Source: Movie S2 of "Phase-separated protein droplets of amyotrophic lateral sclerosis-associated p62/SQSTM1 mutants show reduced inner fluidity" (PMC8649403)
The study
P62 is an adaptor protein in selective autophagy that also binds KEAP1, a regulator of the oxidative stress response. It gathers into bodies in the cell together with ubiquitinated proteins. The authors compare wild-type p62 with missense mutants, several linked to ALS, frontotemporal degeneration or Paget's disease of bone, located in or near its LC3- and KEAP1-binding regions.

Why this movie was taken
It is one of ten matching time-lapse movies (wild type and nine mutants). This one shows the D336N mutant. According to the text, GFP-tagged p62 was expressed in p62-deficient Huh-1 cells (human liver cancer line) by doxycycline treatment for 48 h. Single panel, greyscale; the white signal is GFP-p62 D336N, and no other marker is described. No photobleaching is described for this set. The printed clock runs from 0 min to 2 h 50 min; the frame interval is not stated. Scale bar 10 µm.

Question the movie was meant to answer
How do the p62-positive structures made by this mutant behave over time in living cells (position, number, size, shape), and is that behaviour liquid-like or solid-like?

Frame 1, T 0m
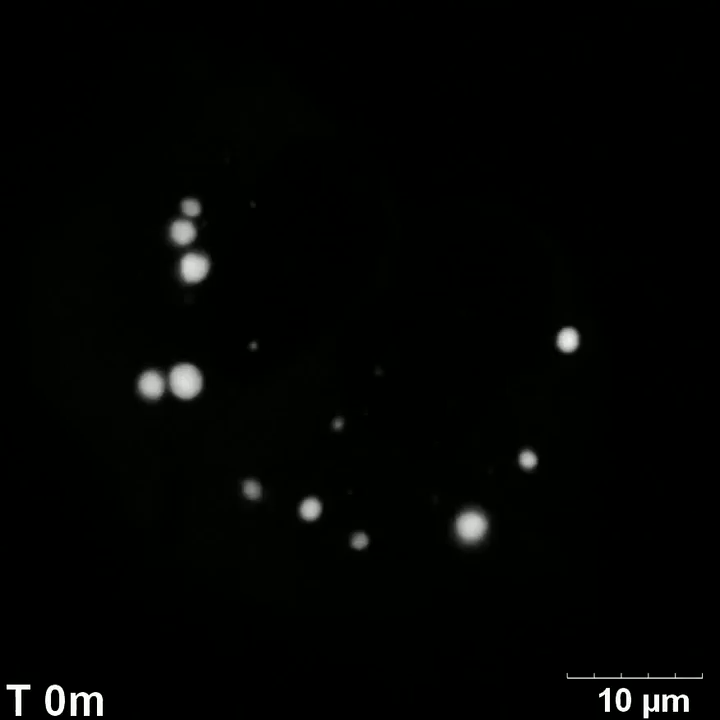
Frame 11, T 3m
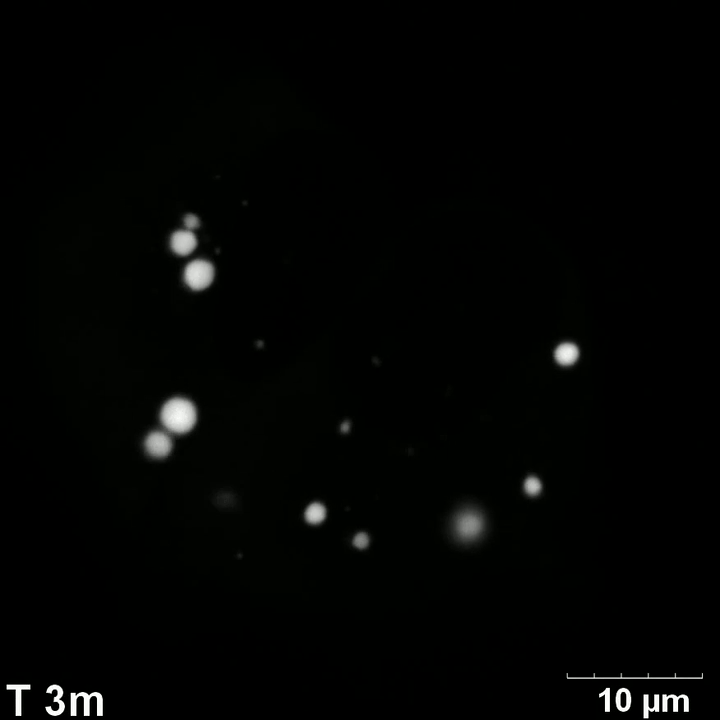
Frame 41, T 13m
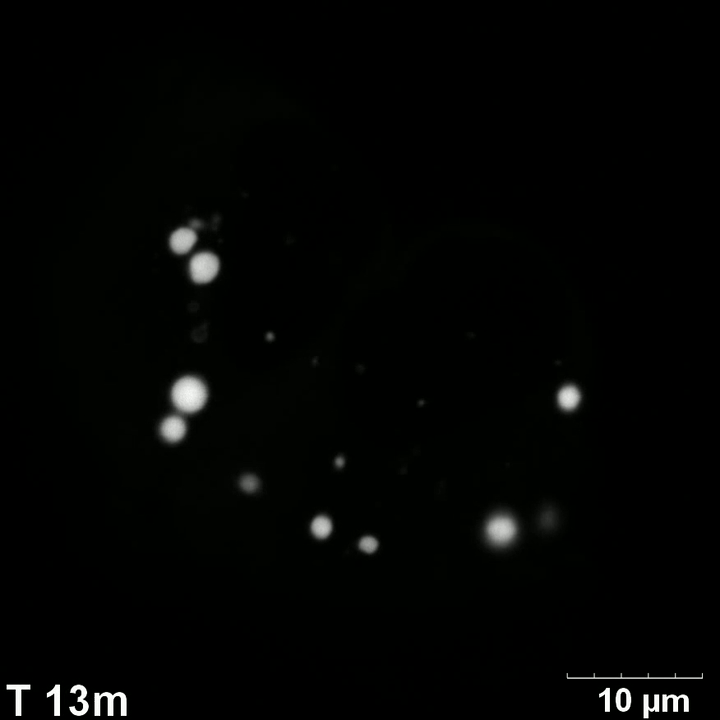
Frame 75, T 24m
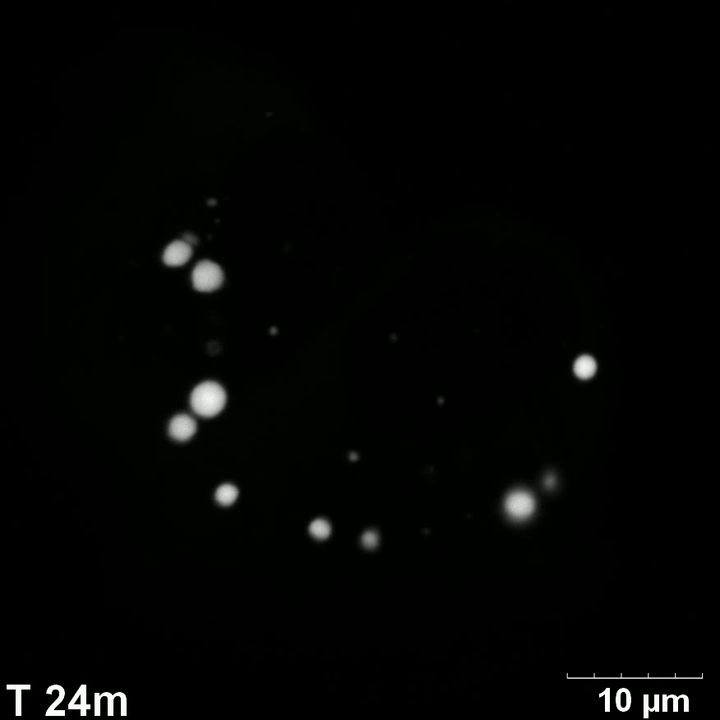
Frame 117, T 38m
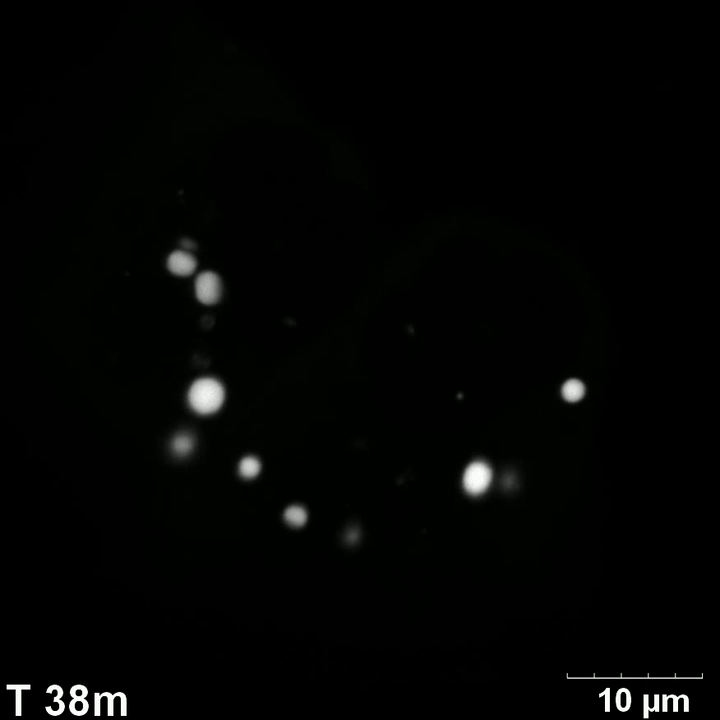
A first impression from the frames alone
Fusion looks gated: couples sit together for 85 min to over 2 h, then merge within minutes. Frames: the pair rolls, parts and returns repeatedly, often edge to edge and in focus (frames 183, 365, 415-447), without a neck. It then fills its notch between about frames 467 and 495. The row's companion sits beside its neighbour from frame 1 and merges only around frames 263-295. Once started, both proceed in roughly 10 min. Inference: the slow step is starting the fusion rather than flow, as if a surface layer, membrane or cytoplasmic film must first give way. From the notes' rounding time of about 10 min for a 3 µm body, the ratio of relaxation time to size is roughly 200 s per µm, a rough estimate. Counting fusions alone would then misread a barrier as solidity when comparing mutants.

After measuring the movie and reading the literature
Neighbouring p62 droplets hover apart before fusing
Two p62 droplets stay neighbours for two and a half hours but are mostly a fraction of a micrometre or more apart, and start merging within about half a minute of their first lasting contact, although one couple in a related movie pressed together for about six minutes without merging.

p62 droplets are expected to merge when they meet. The first reader saw couples that seemed to sit edge to edge for one to two hours, then fuse in minutes, and inferred a gate on starting fusion. The long companionship and quick start of merging are real; long contact is not shown.

What would settle the cause, 3D imaging with a membrane or cytoskeleton marker, does not exist here, and I made no census of contacts. I took one image per 30 s, fitted both bodies of the left pair and calibrated on simulated touching spheres. With both bodies sharp, the median gap before fusion is about 0.4 µm; 2 of 154 images look like contact by the valley between them, about 5% by the gap alone. At 154 min the valley fills in a single step and never reopens. The top companion also shows a gap in its better-focused frames, though its earlier blurred frames are undecided.

Flow afterwards is slow: the left product rounds with a 7-9 min time constant over some 20-25 min, while the top product stays oval for about an hour. The reader's rate fits one body only.

Across three movies, 3 of 4 measured lasting contact-like episodes merged promptly: this pair, one wild-type pair and one D337E merger. These were chosen because they fuse. The fourth speaks against me: the D337E couple pressed together with a dark seam for about six minutes, parted, and merged 40 min later. One measured couple in each other movie hovers: wild type for about 29 min and W338A L341A for 157 min. In both, the closest gaps overlap what touching would give. A crude shuffle also predicts more contacts than were seen.

I favour gap closure as the slow step, at about even odds, with a thin film or membrane barrier a strong rival: separations below about 0.1 µm cannot be told from touching. One LC3-binding-dead couple argues against an LC3-bound membrane as the only spacer. ER frequently surrounds p62 bodies in electron micrographs, so a physical spacer is plausible, but inferred.

In these cells, a wild-type couple also waits, so waiting alone is no sign of solidity; no comparison of mutants is made. The source paper says only that bodies occasionally fuse, and Figs 6 and 7 measure shape, size, number and FRAP. Delayed coalescence is known elsewhere, for example in modelled nucleoli. What is new is a modest measurement on a handful of couples.

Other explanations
1. Thin film, membrane or surface barrier at contact (the reader's reading): about 0.35. For: the D337E seam; S9 couple with fitted gap below 0.7 µm in 81% of 313 images over 157 min without fusing; repeated sub-0.1 µm approaches in the left pair. Against in this movie: no sustained contact in the left pair before fusion. LC3-bound membrane as sole spacer is disfavoured by one S9 couple; D336N itself was not tested with a membrane marker.
2. Vertical separation only (the reader's refuting case): about 0.1 as the whole cause. It explains blurred overlaps (frames 198, 242, 372-378), but many gaps appear with both bodies sharp.
3. Solid or very viscous droplets as cause of the wait: below 0.05, since the left product flows and rounds. The top product's persistent oval is unexplained; confinement or local stiffness is possible.
4. Encoding, repeats or saturation: below 0.05.

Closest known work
Nearest opened: PMC7782522 (passages). Same group, GFP-p62 in Huh-1 cells 'occasionally fuse'; p62 bodies called low-liquidity gels; ER frequently surrounds p62 bodies in electron microscopy. Left as new: a measured pre-fusion gap and prompt merger after lasting contact, in a few couples.
PMC5939046 (opened, passages): p62 bodies fuse in Atg12-null cells and in vitro, slow FRAP. No pre-contact delay found.
PMC8613291 (opened, passages): modelled nucleoli remain two droplets because chromatin gives a coalescence barrier; same idea, different organelle.
PMC11788481, PMC8924231, PMC8811844, PMC8316449 (not opened, abstracts): arrested or multi-droplet states, mostly simulation or in vitro. PMC8758715 (not opened): interfacial protein clusters.

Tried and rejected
A check gave no output; the fit was simplified. Raw fitted gaps were first read as true gaps, then corrected by simulation. Tracking failed for the row merger and, after about 30 min, for the top companion; both were judged by eye, and in the row merger two outlines stay visible for about 10 min (frames 372-399), which may be vertical overlap or slow merging, so it is not counted as prompt. Tethering: velocity correlations are weak (0.09, 0.27), so none is claimed. The rate of 200 s/µm is the right order for one body only. Only one S9 pair was measured.

